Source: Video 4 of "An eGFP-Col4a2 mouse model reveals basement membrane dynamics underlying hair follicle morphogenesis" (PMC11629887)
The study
The authors tag the endogenous mouse collagen IV alpha 2 chain (COL4A2) with eGFP, film the basement membrane of hair follicles developing in cultured embryonic skin, and test how it behaves with and without an inhibitor of matrix metalloproteinases (MMPs).

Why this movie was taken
It is the inhibitor-treated example in a photobleaching (FRAP) experiment. Dorsal skin from E12.5 eGFP-Col4a2 embryos was cultured as explants and treated with the broad-spectrum MMP inhibitor batimastat (3 µM), for 16 h before FRAP according to the text. Green is eGFP-COL4A2, which marks the basement membrane; cells themselves are not labelled. One panel, confocal, showing one follicle. eGFP was bleached with a 488-nm laser in three regions, marked by open arrowheads in the first and last frames: tip (blue), lower stalk (orange) and follicular-interfollicular junction (gray). Frames are about 16 min 13 s apart; the clock (h:min:s) runs from 0:00:00 to 18:54:28. Scale bar 20 µm.

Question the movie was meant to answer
With MMPs inhibited, what happens to the eGFP-COL4A2 signal in each bleached region over time, and does it differ between regions?

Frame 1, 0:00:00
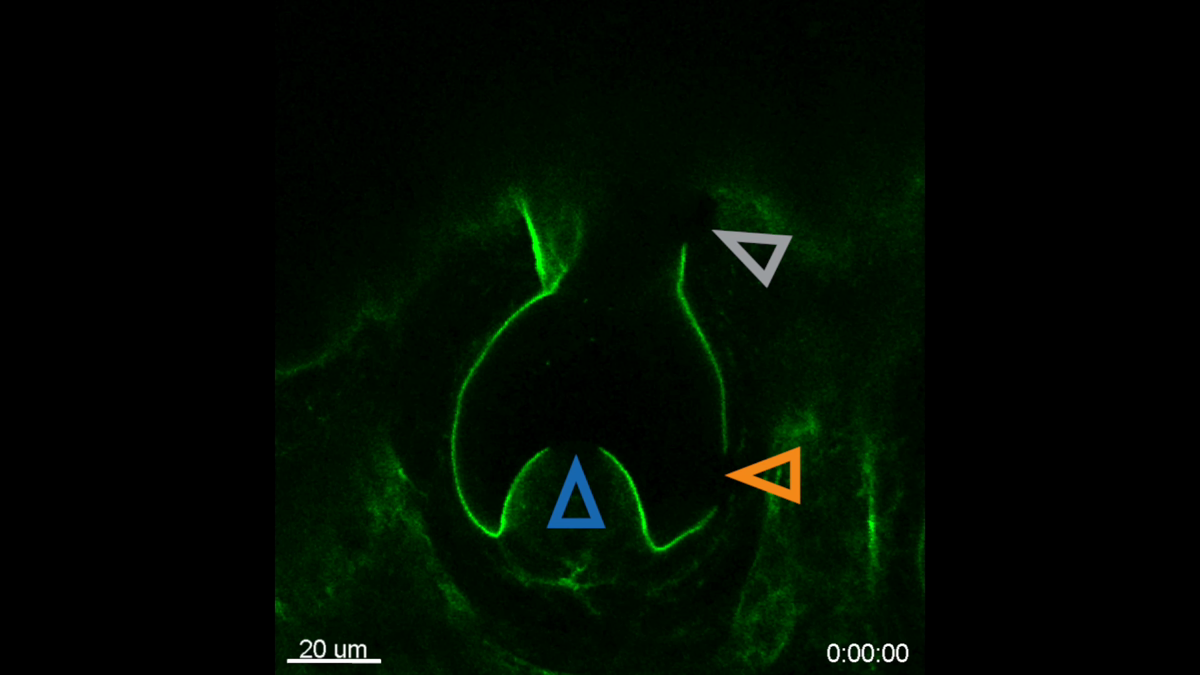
The basement membrane of this developing follicle is a thin sheet between the epithelium, which fills the dark bulb and neck, and the dermis. At the follicle's lower end the sheet folds inward over a dome of mesenchyme, most likely the forming dermal papilla. Its collagen IV heterotrimers, carrying the tagged α2 chain, are secreted, then crosslinked into a network alongside laminin. As a follicle grows, that network must gain area without losing continuity, so new collagen IV has to be inserted and old material rearranged or removed. MMPs can cleave matrix and so may assist; batimastat inhibits them here.

Bleaching destroys fluorescence but should leave the collagen in place, so these are optical gaps, not holes. The sharp, roughly 10–12 µm breaks at the tip, over the dome's apex, and in the lower stalk show this, as does the dark stretch at the follicular-interfollicular junction. The opposite, unbleached side remains continuous and serves as a reference. Signal returning evenly across a gap would suggest new incorporation, whereas ingrowth from its edges would suggest lateral movement; a widening gap would suggest stretching or expansion of the sheet. Fainter dermal strands probably include vessel basement membranes and other matrix.

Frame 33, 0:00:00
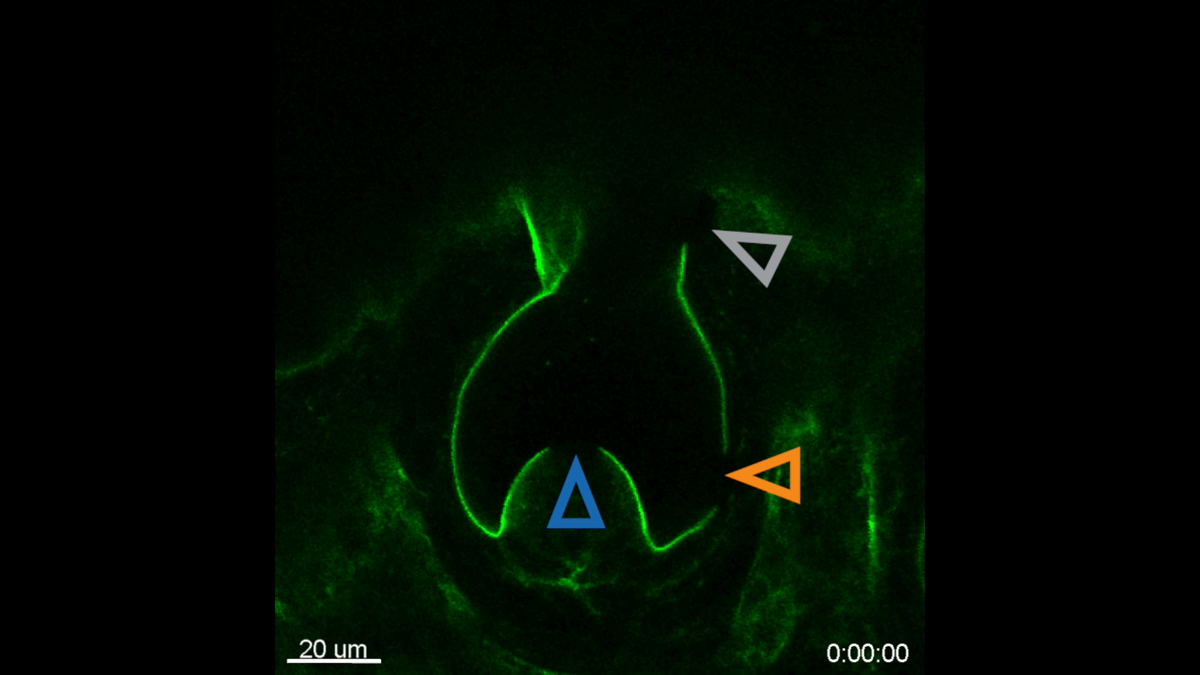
The follicle has had no time to respond: the clock still reads 0:00:00 and this is the same first time point held on screen, so the unchanged signal says nothing yet about how stable collagen IV is. All three bleached stretches remain dark, and the membrane beside them ends at the same places. This is the baseline for judging any later recovery or widening.

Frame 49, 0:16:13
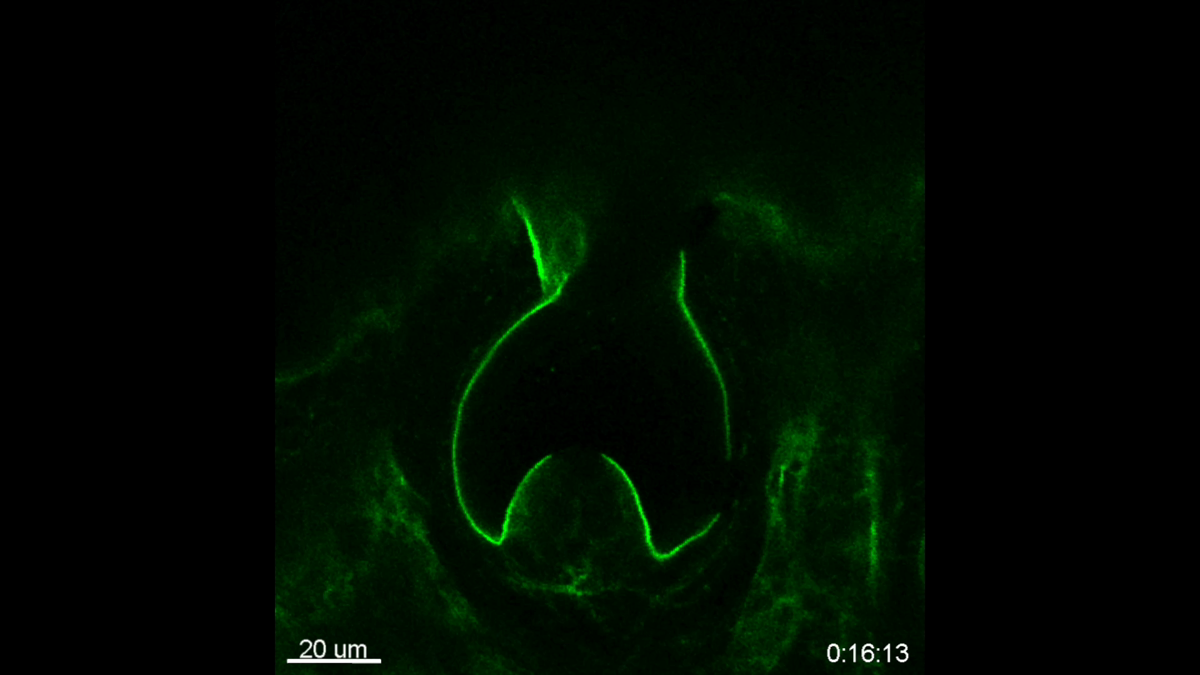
The collagen IV network holds its bleached pattern through the first 16 minutes, as expected of a crosslinked polymer whose subunits cannot drift sideways. At the tip and lower stalk the fluorescent ends stay sharp, and the gaps remain about 11 and 12 µm wide, with no clear signal filling them. The junction is also still dark. A freely diffusing pool would probably have blurred these edges or partly refilled the gaps by now, so most of the visible eGFP-COL4A2 appears to be anchored. Any new incorporation is too little to detect.

The sheet is not measurably stretching either: both sides of the follicle and the dermal strands below it shift together by about 1.5 µm, which is drift of the explant rather than growth. The fold beside the neck and the interfollicular signal look somewhat clearer, probably from a slight focus change. Such early stability cannot be credited to batimastat, since secretion and remodelling probably need hours to show.

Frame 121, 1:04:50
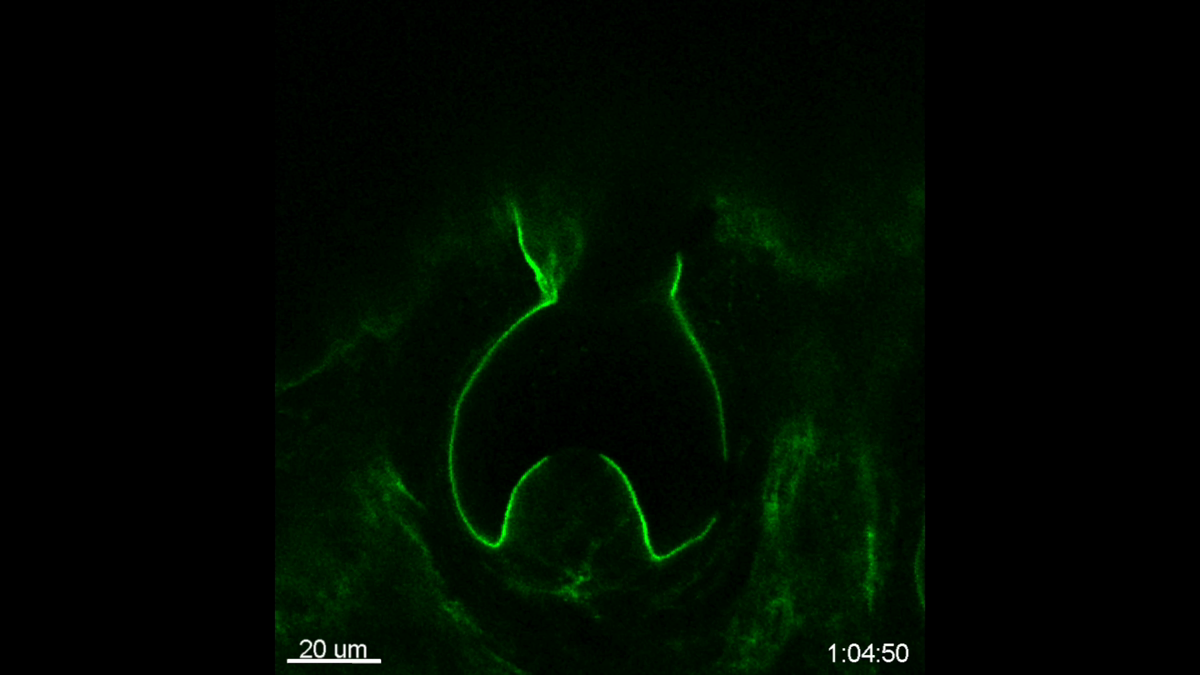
The follicle's neck is bending inward while its collagen IV network stays in place, so the basement membrane is deforming with the tissue rather than visibly exchanging its material. On the side carrying the stalk bleach, the bend at the neck sharpens step by step and moves about 1 µm further inward than the membrane below it. The neck narrows by roughly 2 µm, while the bulb keeps its width. Epithelial cell rearrangement or contraction, or pressure from the surrounding dermis, could cause this; a slight tilt of the explant could also contribute, since the opposite fold and dermal strands change in appearance too.

The tip and lower-stalk gaps remain about 11 and 13 µm wide, with ends still distinct, and the junction stays dark. The membrane is therefore bending without measurable stretching at these marks. A trace of signal may cross the tip, but it is too weak to call recovery. After an hour, no regional difference is established.

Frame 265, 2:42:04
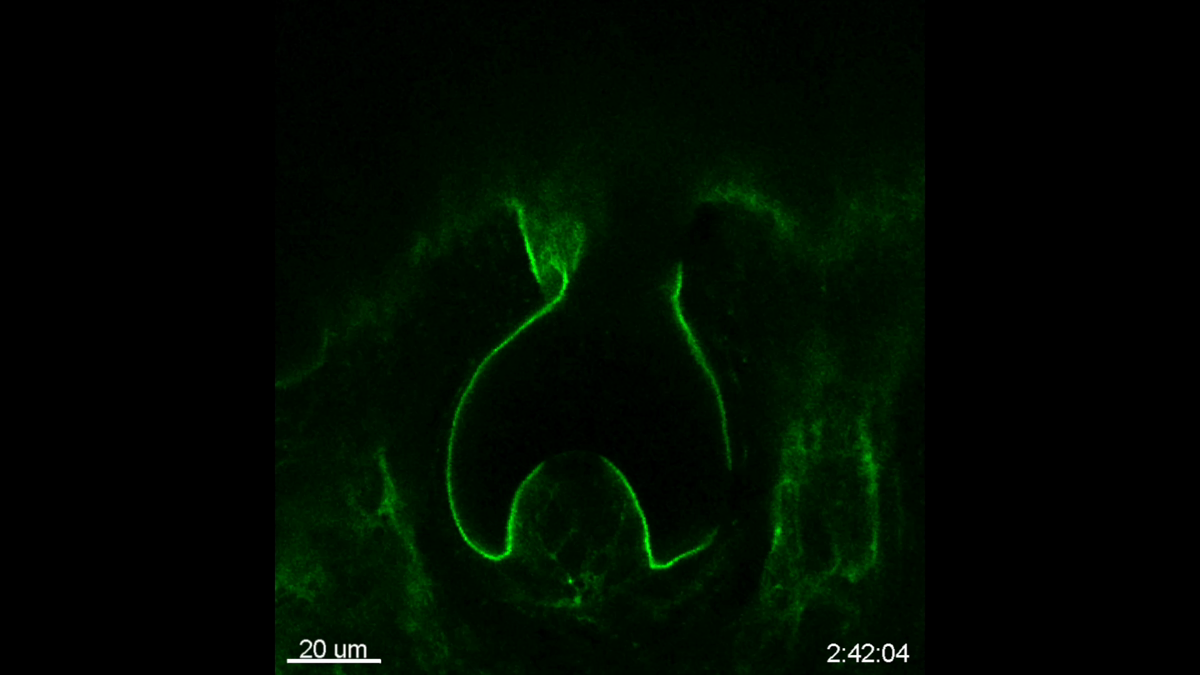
The bulb appears to be growing down around the papilla while its anchored collagen IV network moves with it. The two epithelial lobes end roughly 2 µm deeper, but the papilla's apex barely shifts, so the pocket deepens by about 1.5–2 µm and its base narrows. Epithelial growth or rearrangement probably drives this; a tilted optical plane could contribute. Tilt is more likely at the neck, where the fold opposite the stalk bleach now shows a broader patch of basement membrane while nearby dermal strands change too.

At the tip, a faint arc of COL4A2 persists across the dome in successive frames. It is even rather than advancing from the edges, which fits sparse new incorporation, although residual unbleached protein remains possible. The lower stalk shows no comparable line, and the junction stays dark. Both measurable gaps, about 12 and 13.5 µm, are at most slightly wider, so little stretching is established. Any tip–stalk difference is only a hint.

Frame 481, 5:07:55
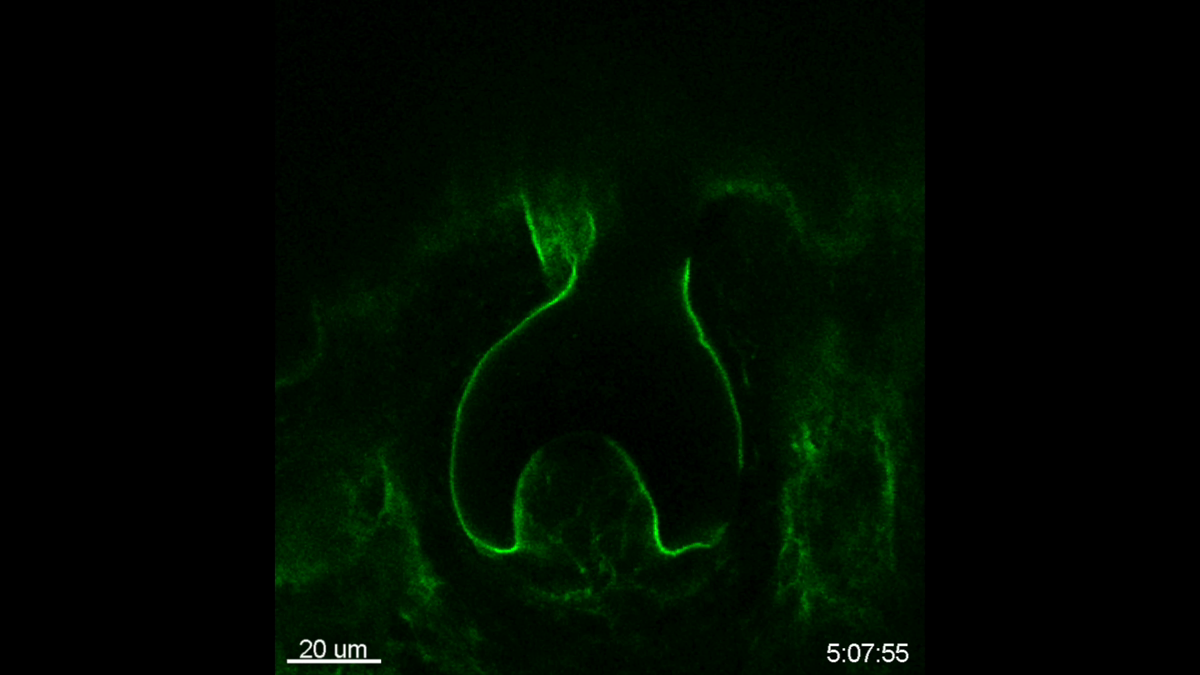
The papilla dome rises into the bulb, and its basement membrane probably stretches over the apex. Relative to the folds at its base, the apex climbs gradually by about 2 µm while the base width holds. Papilla growth or packing, or epithelial movement around it, could drive this. The bleached tip widens from about 12.5 to 14 µm, and the fluorescent network beside it dims, consistent with existing collagen IV spreading over more surface, though a changed optical plane could contribute.

The faint arc across the tip persists without clear brightening, so incorporation remains slow at best. In contrast, the lower-stalk gap stays near 13–14 µm and dark, and the labelled stretch above it keeps its roughly 46 µm length, so this part behaves as anchored, inextensible sheet. The junction remains dark. A regional difference in stretching is emerging, but not one in recovery.

The neck bend has smoothed out, so the earlier inward bending was a reversible deformation or tilt, not sustained constriction.

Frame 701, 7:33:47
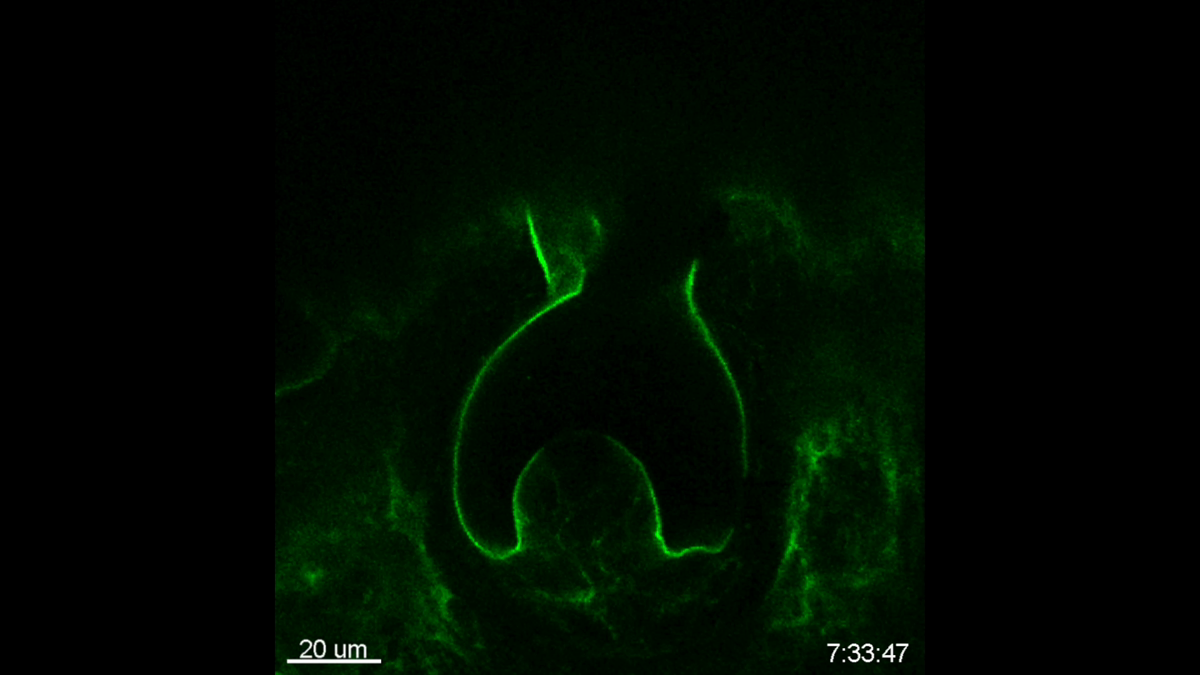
The papilla swells into a rounder dome while its base stays narrow, so more basement membrane now covers its flanks. The pocket deepens by up to about 1.5 µm and the dome widens by only about 1.5 µm at mid-height, mostly between 6:12 and 6:45, while the base stays near 30–32 µm. Papilla packing or growth, or the epithelial lobes closing around it, could drive this; a shifted optical plane may contribute, as the neck fold and lower lobe edge also change appearance.

The bleached tip does not widen further, staying near 14 µm, although the labelled flanks look about 2 µm longer. The stretching I suggested at the apex is therefore unconfirmed as a sustained process.

The tip keeps its faint, even arc without clear brightening. The lower-stalk gap stays near 12–13 µm with at most a trace inside, and the junction stays dark. After seven and a half hours, collagen IV remains largely anchored in place, with incorporation too slow to show a convincing regional difference in recovery.

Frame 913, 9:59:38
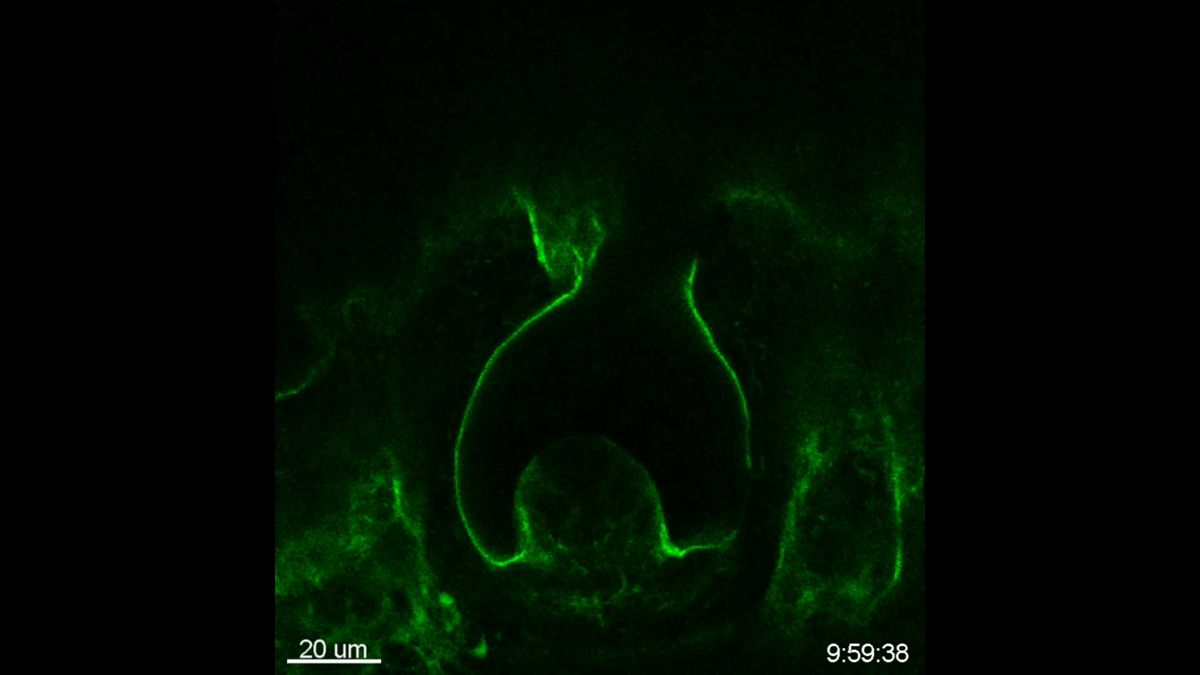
The follicle now largely holds its shape while the basement membrane at the papilla base turns oblique to the optical plane. The bulb and dome keep their widths, and the lobes descend by no more than about 1 µm, so the earlier swelling of the papilla has slowed. From about 8:20 the crisp lines at the dome's base spread into the papilla side, its upper flanks dim, and dermal strands, probably vessel walls, sharpen. Changes at several sites suggest tissue rotation or altered focus, although new matrix around the papilla base could contribute.

This affects the FRAP reading: the tip's edges look less distinct mainly because the flanks have faded, while the faint arc itself has not clearly brightened. The lower-stalk gap measures about 14–15 µm, but its blurred lower end makes widening uncertain; only a trace crosses it. The junction stays dark. After ten hours with MMPs inhibited, recovery remains minimal everywhere, without a convincing regional difference.

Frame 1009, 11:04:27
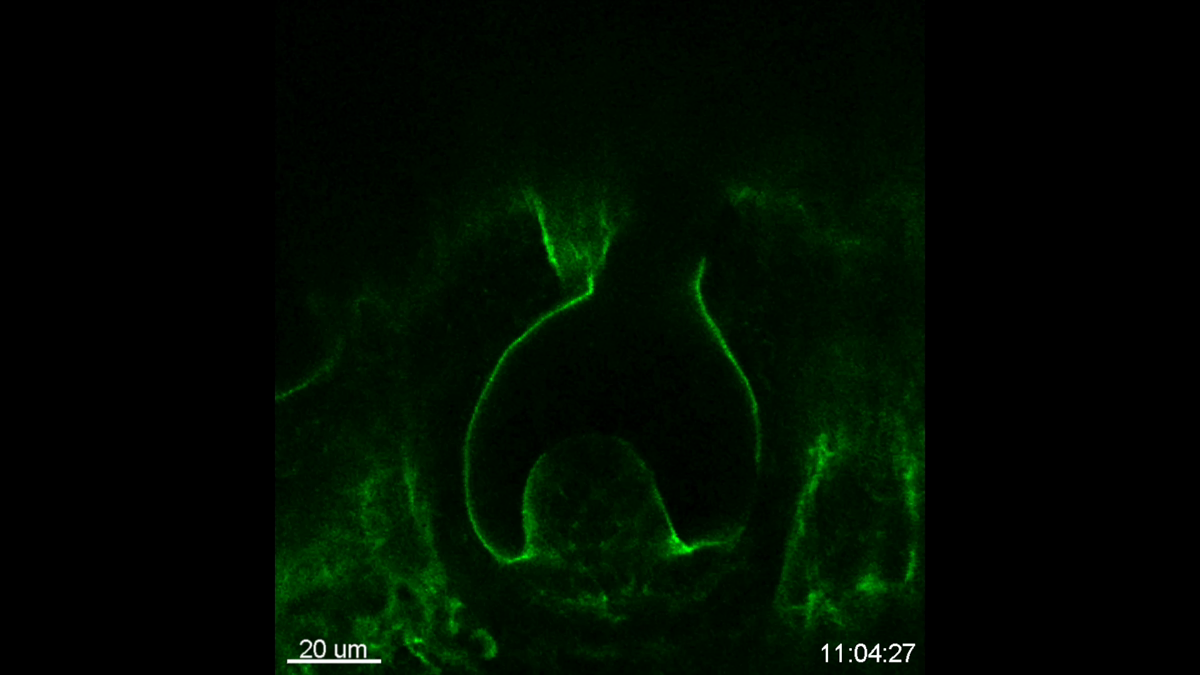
The papilla dome loses some of its rounded bulge while the follicle around it keeps its size, so the earlier swelling was not sustained growth. The flank on the stalk-bleach side straightens into a slope, mostly in the first half hour, and the dome narrows by about 1.5 µm at mid-height, although its apex and the bulb width hold. Papilla cells may be repacking, or the slice may cross the dome at a different level. The flanks are again thinner, crisper lines and the haze at the base has partly cleared, which favours a changed plane and weakens the idea of new matrix there. The roughly 2 µm sideways shift of follicle and dermis is explant drift.

The collagen IV network still keeps its bleach marks. The lower-stalk gap remains near 14–15 µm with only a trace across it, the tip arc stays faint, and the junction is dark. After eleven hours, incorporation remains minimal at all three sites.

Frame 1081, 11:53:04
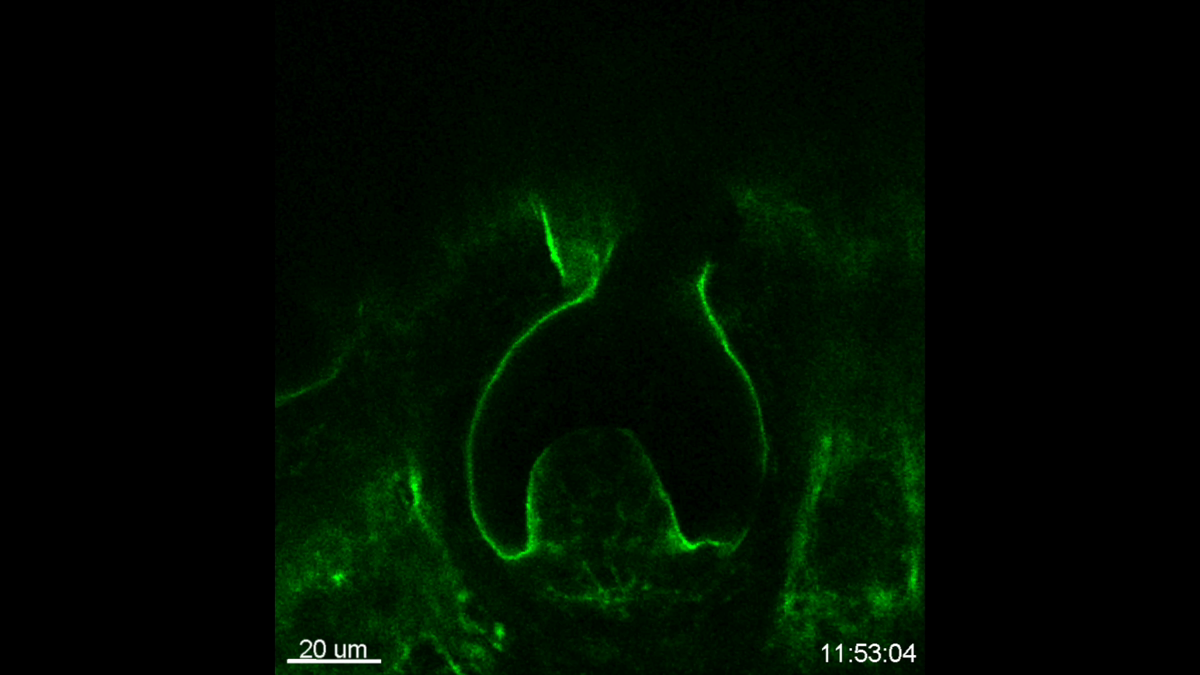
The follicle mostly holds its form and its collagen IV network stays fixed, while the dermis beside it changes more. The neck and bulb keep their widths to within about 1 µm. The dome's apex sits roughly 1 µm higher above its base, too little to separate from a shifted optical plane. Outside the follicle, opposite the stalk bleach, looped strands fade while a short strand brightens. Beneath the papilla, fine radiating fibres become distinct. Mesenchymal cells or vessels may be moving matrix there, but tissue passing through focus explains the joint changes more simply.

The lower lobe's edge is crisper and hooks up toward the stalk gap, which still spans about 14–15 µm with only a trace inside; the earlier blur there therefore probably reflected an oblique membrane, not new COL4A2 deposition. The tip arc remains faint and the junction dark. At nearly twelve hours, new incorporation is still minimal at every mark, and no region is clearly recovering faster.

